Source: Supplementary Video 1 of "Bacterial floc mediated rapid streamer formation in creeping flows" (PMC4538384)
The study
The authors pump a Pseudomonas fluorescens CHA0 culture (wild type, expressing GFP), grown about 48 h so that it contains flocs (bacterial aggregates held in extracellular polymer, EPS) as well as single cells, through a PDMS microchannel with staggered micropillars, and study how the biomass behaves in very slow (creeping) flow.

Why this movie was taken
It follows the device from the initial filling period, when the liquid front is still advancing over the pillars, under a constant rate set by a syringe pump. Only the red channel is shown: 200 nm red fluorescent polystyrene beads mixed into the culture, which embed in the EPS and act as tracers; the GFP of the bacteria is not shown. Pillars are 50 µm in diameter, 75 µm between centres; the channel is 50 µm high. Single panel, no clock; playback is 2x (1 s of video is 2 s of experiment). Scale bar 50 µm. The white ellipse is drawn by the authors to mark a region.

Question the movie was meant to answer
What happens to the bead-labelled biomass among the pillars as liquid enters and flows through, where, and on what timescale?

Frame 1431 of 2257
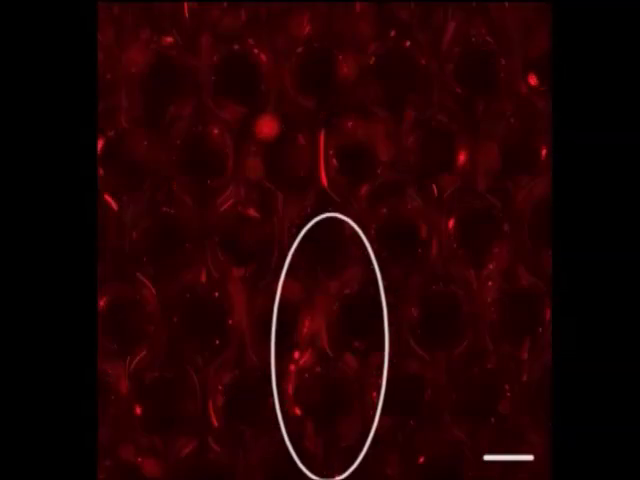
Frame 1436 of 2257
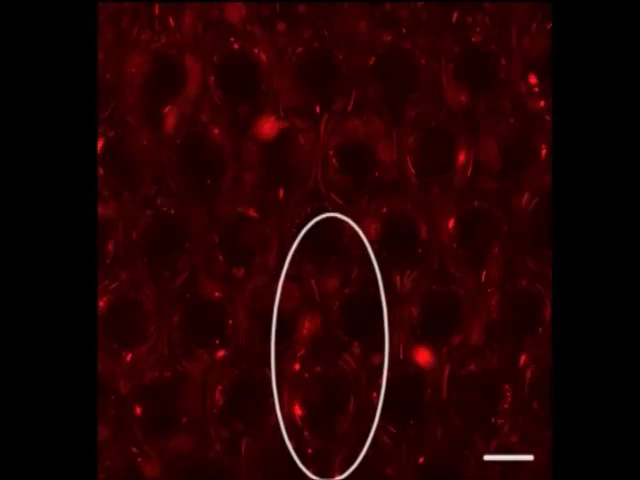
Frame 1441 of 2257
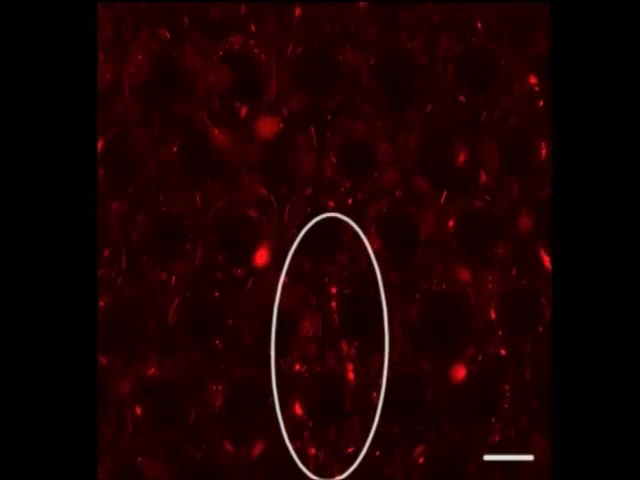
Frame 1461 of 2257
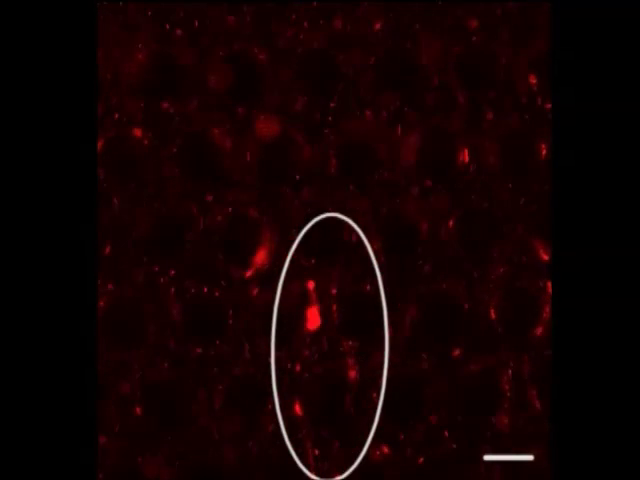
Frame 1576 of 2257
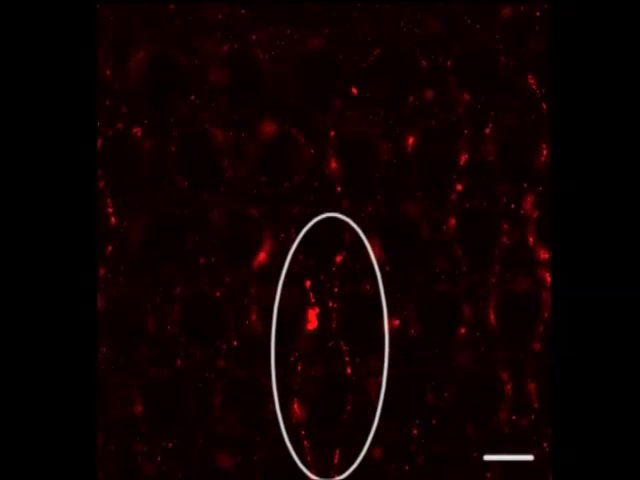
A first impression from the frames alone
Filament onset looks switch-like and field-wide: footholds that made no lasting lines for hundreds of frames are followed by several lines within seconds of a change to sustained flow. Seen: attached clumps exist from about frames 446-525 onward, yet tails and bead alignments before 1429 do not last. After the streaks at 1431, lines are present in separate places by 1441-1576. Inference: stop-and-go loading may let EPS recover or re-form between bursts, so creep into threads would need uninterrupted load longer than the matrix relaxation time. Established knowledge: biofilm EPS is viscoelastic and creeps under sustained stress. The competing explanations are a plain rise in shear, or more flocs delivered per second, because speed, continuity and delivery all changed together. Near-simultaneous onset at distant sites favours a global trigger over local chance. The imaging settings probably changed at the same moment, so part of the contrast gain may be optical.

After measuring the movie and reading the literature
Bacterial threads multiply as filling spurts end
As liquid stopped entering a pillar channel in spurts and surged through, 9 of 20 lasting threads of bacterial slime appeared within about two seconds, a change the authors already describe, while the rest formed earlier or later.

Two tests that would settle the cause, pulsed against steady flow at matched peak shear and a pre-wetted device, cannot be run on this movie. It holds one transition, and the only other movie starts after threads exist.

What is seen: liquid enters in spurts. While the front is visible it advances row by row. After it leaves the view the suspended beads still alternate between motion and rest, in 22 bursts after frame 540, median 1.07 s, longest 2.93 s. At about frame 1431 beads become long streaks; streaked features rise from 1.5% in bursts to 20% and fall back to 3% by 1445, and flow is then nearly continuous.

Threads multiply at this moment, but not all at once. Of 20 lines present at 1500-1600, 9 appeared at 1421-1449, 5 earlier, 5 soon after, and 1 could not be timed. No other 28-frame window before 1418 holds more than 2 onsets. The count depends on when lines are chosen: of 22 lines at the end of the movie only 5 date from the transition and 15 came later. A stricter test leaves 5 of 20. Static material had also grown slowly for hundreds of frames, and some early lines lasted. So the clustered, field-wide onset is real, and the 'switch' is partial. A brief haze accompanies it, but static objects do not stay brighter, so display gain does not explain the threads.

The first reader's cause, that creep needs load sustained beyond a relaxation time, is not supported. Three lines with no earlier trace were complete within about 1.3 s, less than the longest earlier bursts. That test is weakened because some flocs had just arrived. I infer a jump in load that stretched attached flocs and also drove new ones onto pillars. The foothold count limits the first half: only 4 of the 9 transition lines had detectable material beforehand. Moving features per frame did not increase, but delivery rate was not measured.

The source paper already contains the main point. Fig. 4b plots recoverable stretch in each burst and a jump to about 6.5 at 95 s, captioned as coinciding with steady flow; Fig. 3b shows a floc compact at 94 s and a streamer at 95 s; the text credits rising shear stress and says formation is faster than biofilm relaxation. All eight figures and both supplement pages were opened. PMC4997318 also says streamers form almost as soon as flow stabilises. What is left is a count, the lines before and after, and a short overshoot that I did not find mentioned.

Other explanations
1. Uninterrupted load longer than the matrix relaxation time (first reader). Probability 0.12. For: recovery between bursts is plotted in Fig. 4b; 5 of 20 lines finished only under continuing flow, and later selection gives more. Against: three lines with no earlier trace completed faster than the longest earlier bursts; stretch plateaus within the bursts in the Fig. 4b inset. New flocs arriving late weaken this test, because they were not exposed to the earlier bursts.
2. More flocs delivered per second. Probability 0.15 alone, 0.6 as a contributor. For: 5 of 9 surge-time lines had no detected foothold; flocs visibly arrive and stick at 1441 and 1461. Against: moving features per frame did not rise (132-193 at 1433-1445, mean 195 in bursts), though streaking may undercount and flux was not measured.
3. Imaging change. Probability 0.04. A haze exists at 1433-1457, but static objects show no lasting gain and lines outlast it.
4. Slow accumulation with no step. Probability 0.04. Accumulation is real before and after, but onsets cluster 9 against at most 2.

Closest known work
Nearest: PMC4538384 (source, opened in full): same event, timing, recovery before and stretch after. What remains new is only a field-wide count (9 of 20 lines at the transition, not all), the earlier and later lines, and the brief overshoot. PMC4997318 (opened, passages around search words): same kind of bead-labelled floc streamers; says formation occurs almost as soon as flow stabilises, typically in seconds, then studies creep and failure; no pulsed-flow test in those passages. PMC9380405 (opened, passages only): streamers and wall shear in straight channels; no pulsed or rapid-onset test in those passages. PMC8526168 and PMC11279707 (abstract openings only, not opened): Maxwell-model streamer growth, and P. fluorescens biofilm yielding.

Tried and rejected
Block displacement tracking gave zero even in streaking frames, so it fails its positive control; residual motion and streak shape were used instead. Raw frame correlation wrongly suggests stillness after 1460 because static threads dominate. The ellipse inflates brightness from 1401 and was masked. The new-versus-previous-window count was too strict to use. The streak-index rise at 2085-2117 was checked as a second surge; frames show brightened static threads, not bead streaks, so the index can be fooled by brightness, although streaks at 1433 are plain by eye. A mild streaked frame at 1349 belongs to a burst and was not analysed further. My earlier wording that the surge mainly stretched attached flocs was narrowed after the foothold count (4 of 9). No absolute speeds were obtained.

